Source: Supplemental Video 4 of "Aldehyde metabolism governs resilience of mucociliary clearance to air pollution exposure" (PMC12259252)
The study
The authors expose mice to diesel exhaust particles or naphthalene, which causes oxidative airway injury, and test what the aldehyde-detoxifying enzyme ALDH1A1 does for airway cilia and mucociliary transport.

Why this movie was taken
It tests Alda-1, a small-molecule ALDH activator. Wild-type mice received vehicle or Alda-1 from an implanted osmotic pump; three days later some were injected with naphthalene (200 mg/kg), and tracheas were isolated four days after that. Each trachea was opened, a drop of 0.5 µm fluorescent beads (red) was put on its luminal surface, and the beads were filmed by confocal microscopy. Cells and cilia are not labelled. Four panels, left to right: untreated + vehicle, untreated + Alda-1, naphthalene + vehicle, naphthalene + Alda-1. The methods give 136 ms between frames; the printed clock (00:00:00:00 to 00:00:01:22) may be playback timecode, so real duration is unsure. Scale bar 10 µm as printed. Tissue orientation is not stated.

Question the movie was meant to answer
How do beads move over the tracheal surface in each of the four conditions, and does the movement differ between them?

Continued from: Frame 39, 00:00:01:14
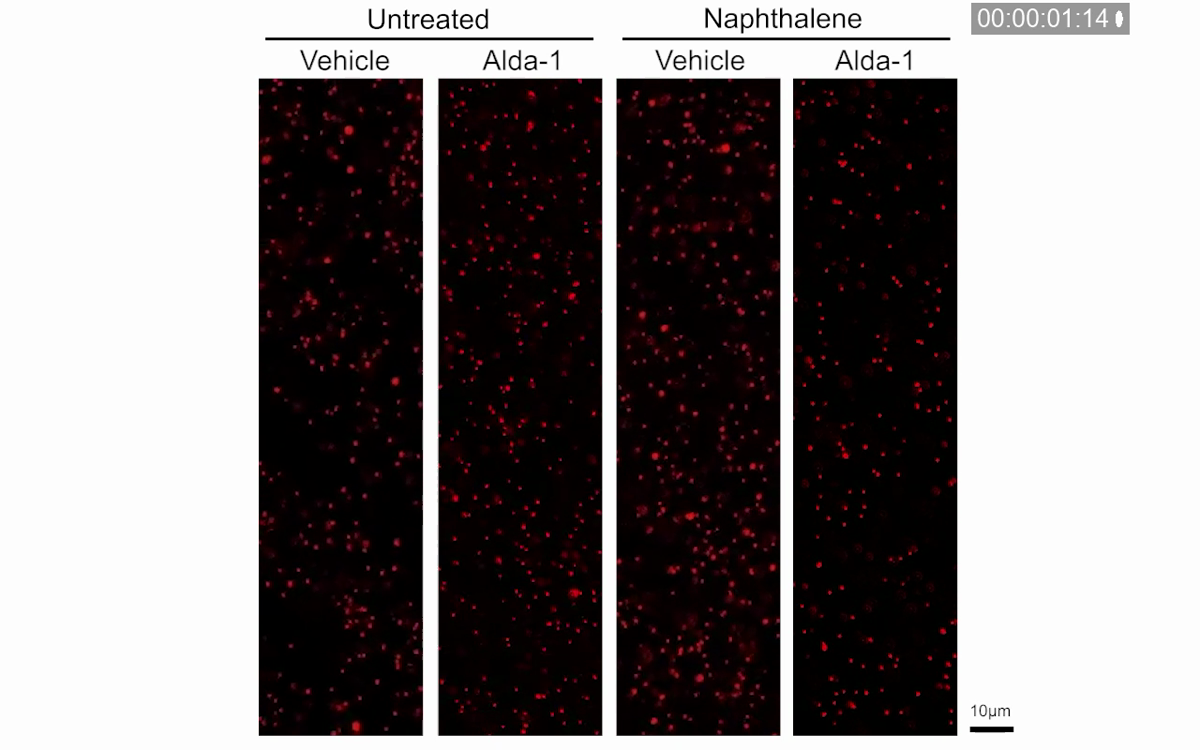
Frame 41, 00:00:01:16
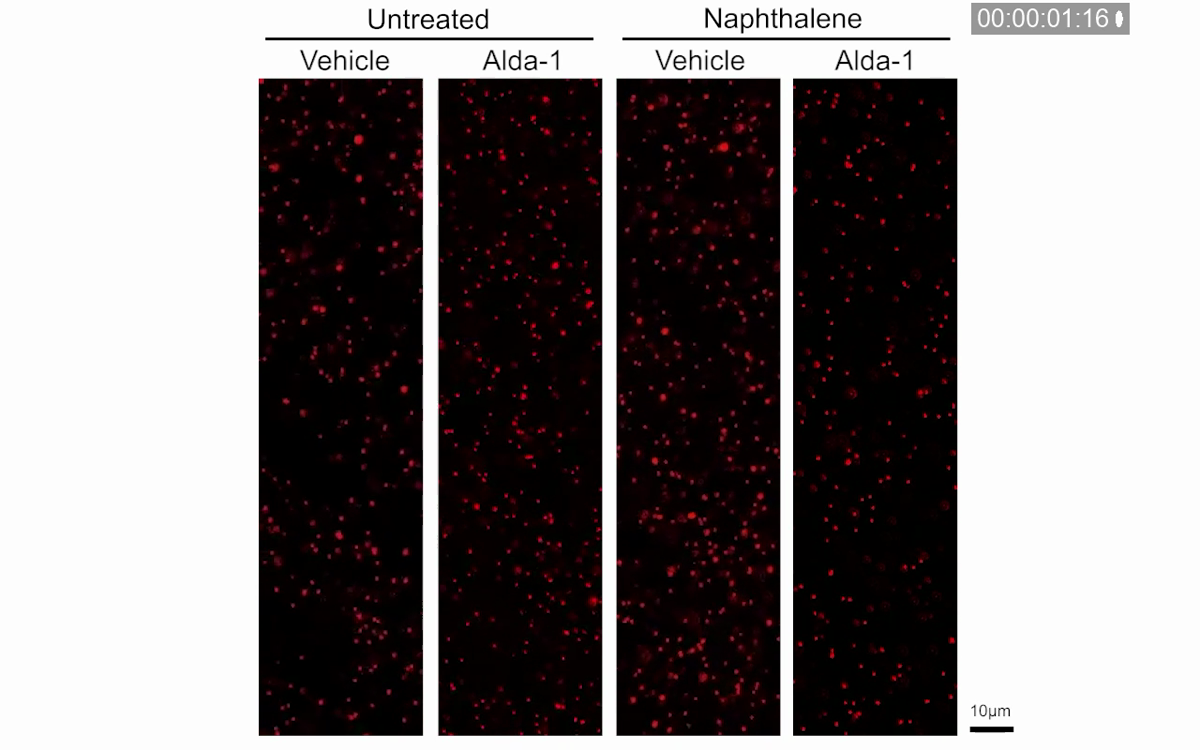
The naphthalene + Alda-1 epithelium again drives fluid unevenly. Beads at the end where flow was weaker before shift about 1.4 µm, mid-field beads 2.4 µm, and those toward the opposite end about 3 µm, all in a broadly shared direction. The repeated gradient probably reflects patchy survival or regrowth of ciliated cells, but a tilted focal plane sampling different heights would look similar.

The untreated epithelia keep pumping diagonally, mostly in the second tick in both, which again suggests video timing. Vehicle beads move about 3 µm, slightly more toward the end that has led before. Alda-1 beads travel together by about 4.5 µm.

After naphthalene + vehicle, some large clumps barely move while two neighbours creep about 0.8 and 1.4 µm. The mean drift is only about 0.4 µm, and Brownian jitter of about the same size makes such unequal steps unremarkable, so they need neither tethering nor local ciliary stirring.

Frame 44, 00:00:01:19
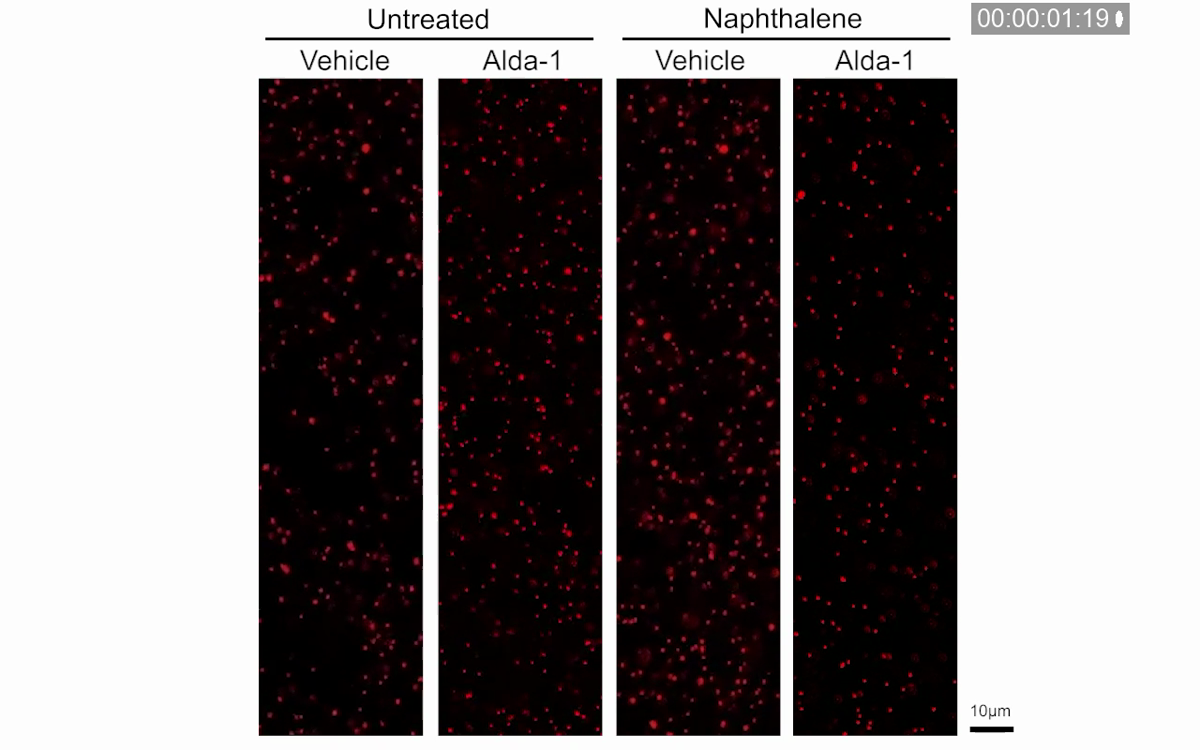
The untreated epithelia keep pumping along their diagonals, and Alda-1 keeps its lead over vehicle. With vehicle, beads travel about 3.1 µm, and with Alda-1 about 4.4 µm; single beads scatter by up to about 1 µm either way through Brownian motion, so individual clumps are a poor guide to regional ciliation. The lead remains clear between these two fields, without showing that the drug speeds uninjured cilia.

After naphthalene + vehicle, most beads still shift about 1 µm or less, though one moves nearly 1.5 µm while its neighbour barely moves. That inequality lies within random jitter around a drift of about 0.5 µm, so effective propulsion is still missing.

After naphthalene + Alda-1, beads advance about 1.4 µm toward the slow end, 2.4 µm in mid-field and 3.2 µm toward the fast end, and a new bright clump is carried in across the upstream side edge. The epithelium is thus still delivering material through the field, consistent with partly spared or repaired ciliary function.

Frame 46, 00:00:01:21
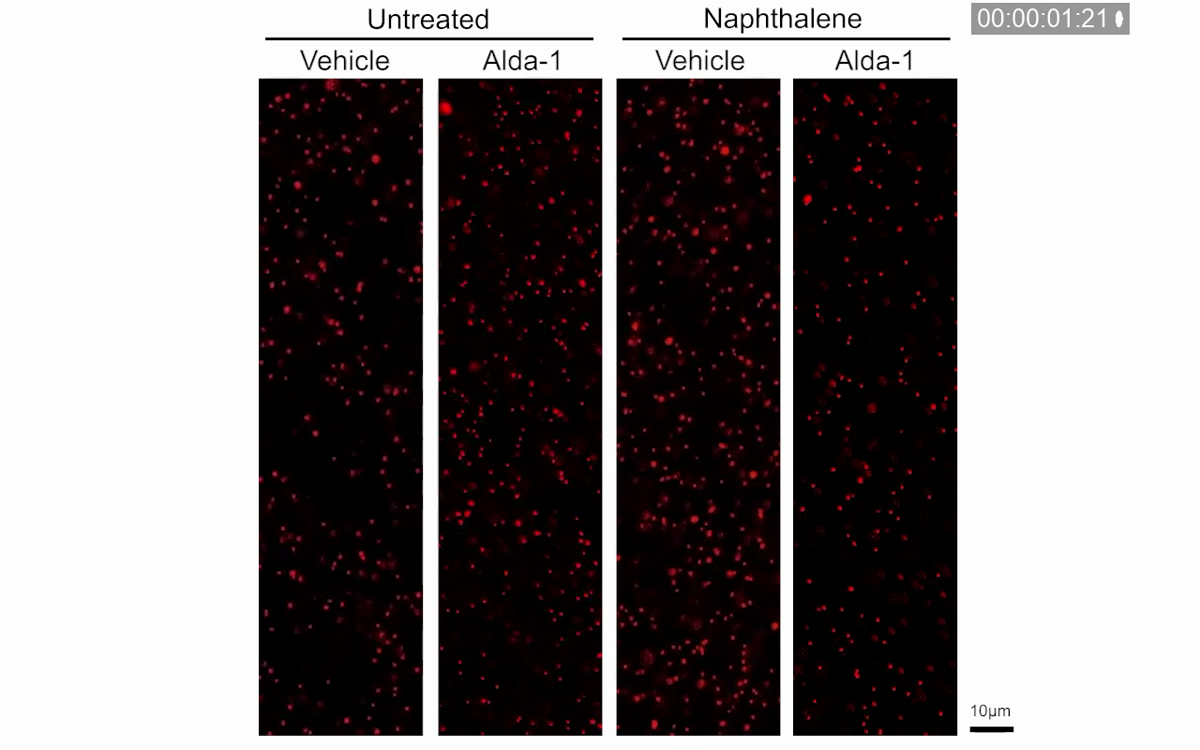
The untreated epithelia keep pumping along their diagonals, with Alda-1 still ahead: its beads travel about 4.4 µm, against about 3 µm for vehicle. Cilia in the Alda-1 trachea probably drive the flow that carries in a large new clump across the upstream side edge, so this flow can move aggregates as well as single beads. Whether the lead reflects the drug or local ciliation remains open.

After naphthalene + vehicle, beads drift about 0.4-0.5 µm on average. One clump shifts roughly 1.5 µm partly sideways, while its neighbour moves about 1 µm mainly along the panel's long axis. Random jitter of about 0.45 µm on each axis can produce that divergence, so it says little about ciliary alignment.

After naphthalene + Alda-1, beads advance about 1.5 µm toward the slow end, 2.6 µm in mid-field and 3.1 µm toward the fast end, which again equals untreated vehicle. The recently arrived clump lies toward the slow end and moves with a shared direction. Directional transport persists, consistent with spared or repaired cilia.

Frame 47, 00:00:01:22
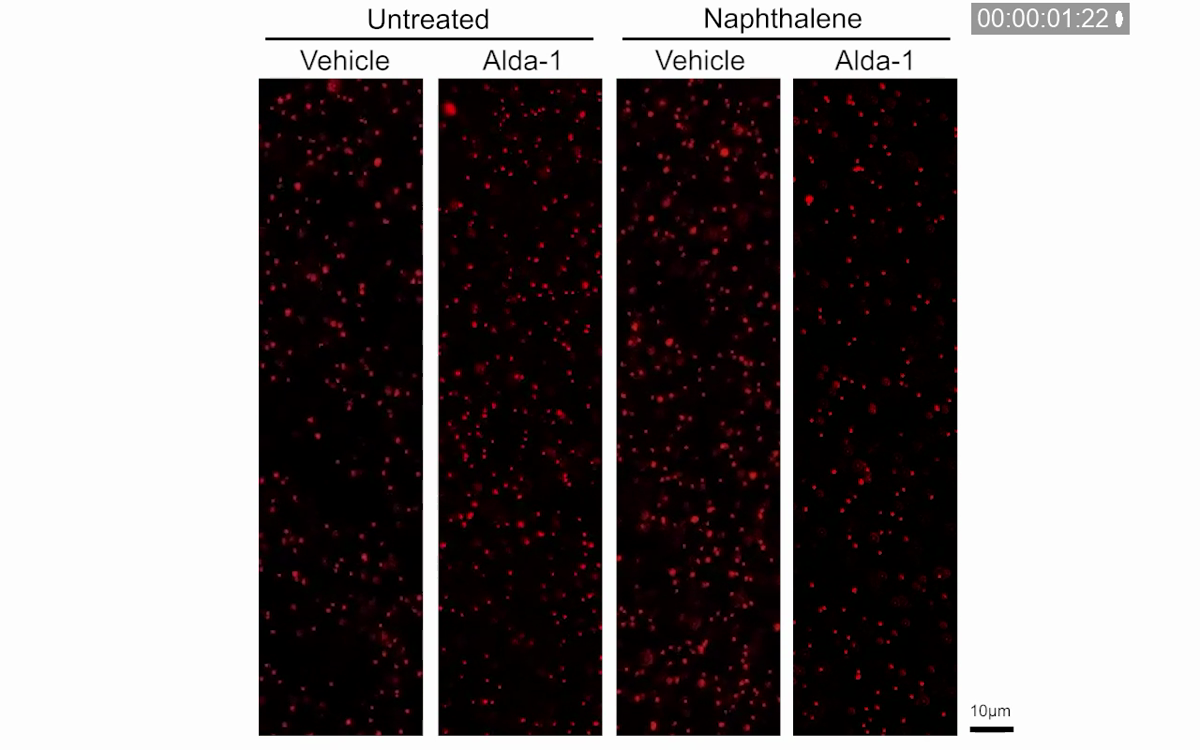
The untreated epithelia keep driving fluid along their established diagonals, though this last interval spans one clock tick and one short step. Beads shift on average about 0.6 µm with vehicle and 0.9 µm with Alda-1, with the large clump still being carried inward. Single beads overlap because their jitter is large against so short a step, but the averages keep the same order as before. After naphthalene + vehicle, the mean shift is about 0.1 µm. After naphthalene + Alda-1, it is about 0.5 µm across the field and about 0.3 µm toward the slow end, where the bright clump lies, so that clump's small step is the local flow rather than a stall.

The ranking therefore holds even here: sustained directional flow in both untreated tracheas, a near stall after naphthalene, and intermediate flow, graded along the field, when Alda-1 preceded injury. That fits aldehyde removal partly protecting ciliated cells or speeding their recovery. With one field per condition and unlabelled cilia, the movie cannot tell whether the naphthalene deficit lies in cilia number, beating or alignment; beads jittering as freely there as elsewhere make thicker mucus at this height less likely.

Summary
Multiciliated cells lining the trachea beat aligned cilia to move fluid and mucus, and beads reveal the resulting flow. From 00:00:00:00 to 00:00:01:22, both untreated epithelia carried beads along steady diagonals, mostly about 2.4-3.8 µm per two-to-three-tick interval with vehicle and 4-5.8 µm with Alda-1. All apparent pauses and spurts were shared by the four panels in one repeating pattern, so they are video timing; beneath it, flow hardly changed. After naphthalene + vehicle, mean drift was only about 0.3-0.6 µm per interval, yet directional, amounting to about 12 µm over the movie toward one end and 4-5 µm toward the other. Beads there jittered as freely as in every other panel, so they were not stuck, and weak, lost or misaligned ciliary beating explains the deficit better than thicker fluid at that height. After naphthalene + Alda-1, flow was directional but steeply graded, from under half the untreated-vehicle rate at one end to equal to it at the other, in every interval. One large clump reached a side edge by 00:00:00:12, and another entered around 00:00:01:17-00:00:01:19. Alda-1 is known as an activator of mitochondrial ALDH2 that lowers toxic aldehydes [PMC8576434], so aldehyde removal probably spared ciliated cells or sped their repair, but the rescue does not by itself point to ALDH1A1.

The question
Movement differs. Over the movie the mean flow carried fluid about 89 µm in untreated + Alda-1, 59 µm in untreated + vehicle, 45 µm in naphthalene + Alda-1 and 9 µm in naphthalene + vehicle. Relative to untreated vehicle that is about 150%, 100%, 75% and 15%, and the order holds in every interval. Frames 00:00:00:00 and 00:00:00:12 show the contrast: tracked clumps move about 15 µm in untreated vehicle, 13 µm after naphthalene + Alda-1 (matching the beads around it), but only 1-3.5 µm after naphthalene + vehicle. Absolute speed stays open: untreated vehicle is about 9 µm/s if one usual step is a 136 ms frame, and about 31 µm/s if the printed clock is real; wild-type mouse trachea has been measured at about 47 µm/s [PMC8008965]. The movie answers clearly for these fields, but only partly for the conditions, with one field each, unlabelled cilia and possible passive flow. In the study's Supplemental Video 2, a naphthalene-exposed *Aldh1a1*+/+ field moves as fast as untreated vehicle here, so a stall is not seen in every exposed field.

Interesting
1. Residual creep after naphthalene + vehicle is graded and changes direction slightly along the field, with normal Brownian jitter. Feeble surviving cilia or passive drift could cause it. I am confident of the pattern, less of the cause. Image beating at high speed, then stain the same field for cilia and basal-body orientation; ATP-depleted tissue would measure passive flow.

2. Alda-1 accompanies flow about one and a half times faster without injury, throughout. Baseline aldehydes might restrain cilia, but untreated or PBS *Aldh1a1*+/- fields in the companion movies already span about half to all of the Alda-1 rate without the drug. The lead is clear; a drug effect is doubtful. Measure beat frequency, ciliation and flow in many blinded tracheas, including ALDH1A1-deficient ones.

3. Flow after naphthalene + Alda-1 rises about two-and-a-half-fold along the field and turns slightly, with no change over time. Protection or regrowth may be patchy; however, a PBS-treated *Aldh1a1*-/- field in Supplemental Video 3 shows a similar gradient, so field position or bead height could mimic it. The gradient is certain, its cause is not. Track beads in three dimensions over labelled cilia, and sample several days after injury to separate sparing from repair.

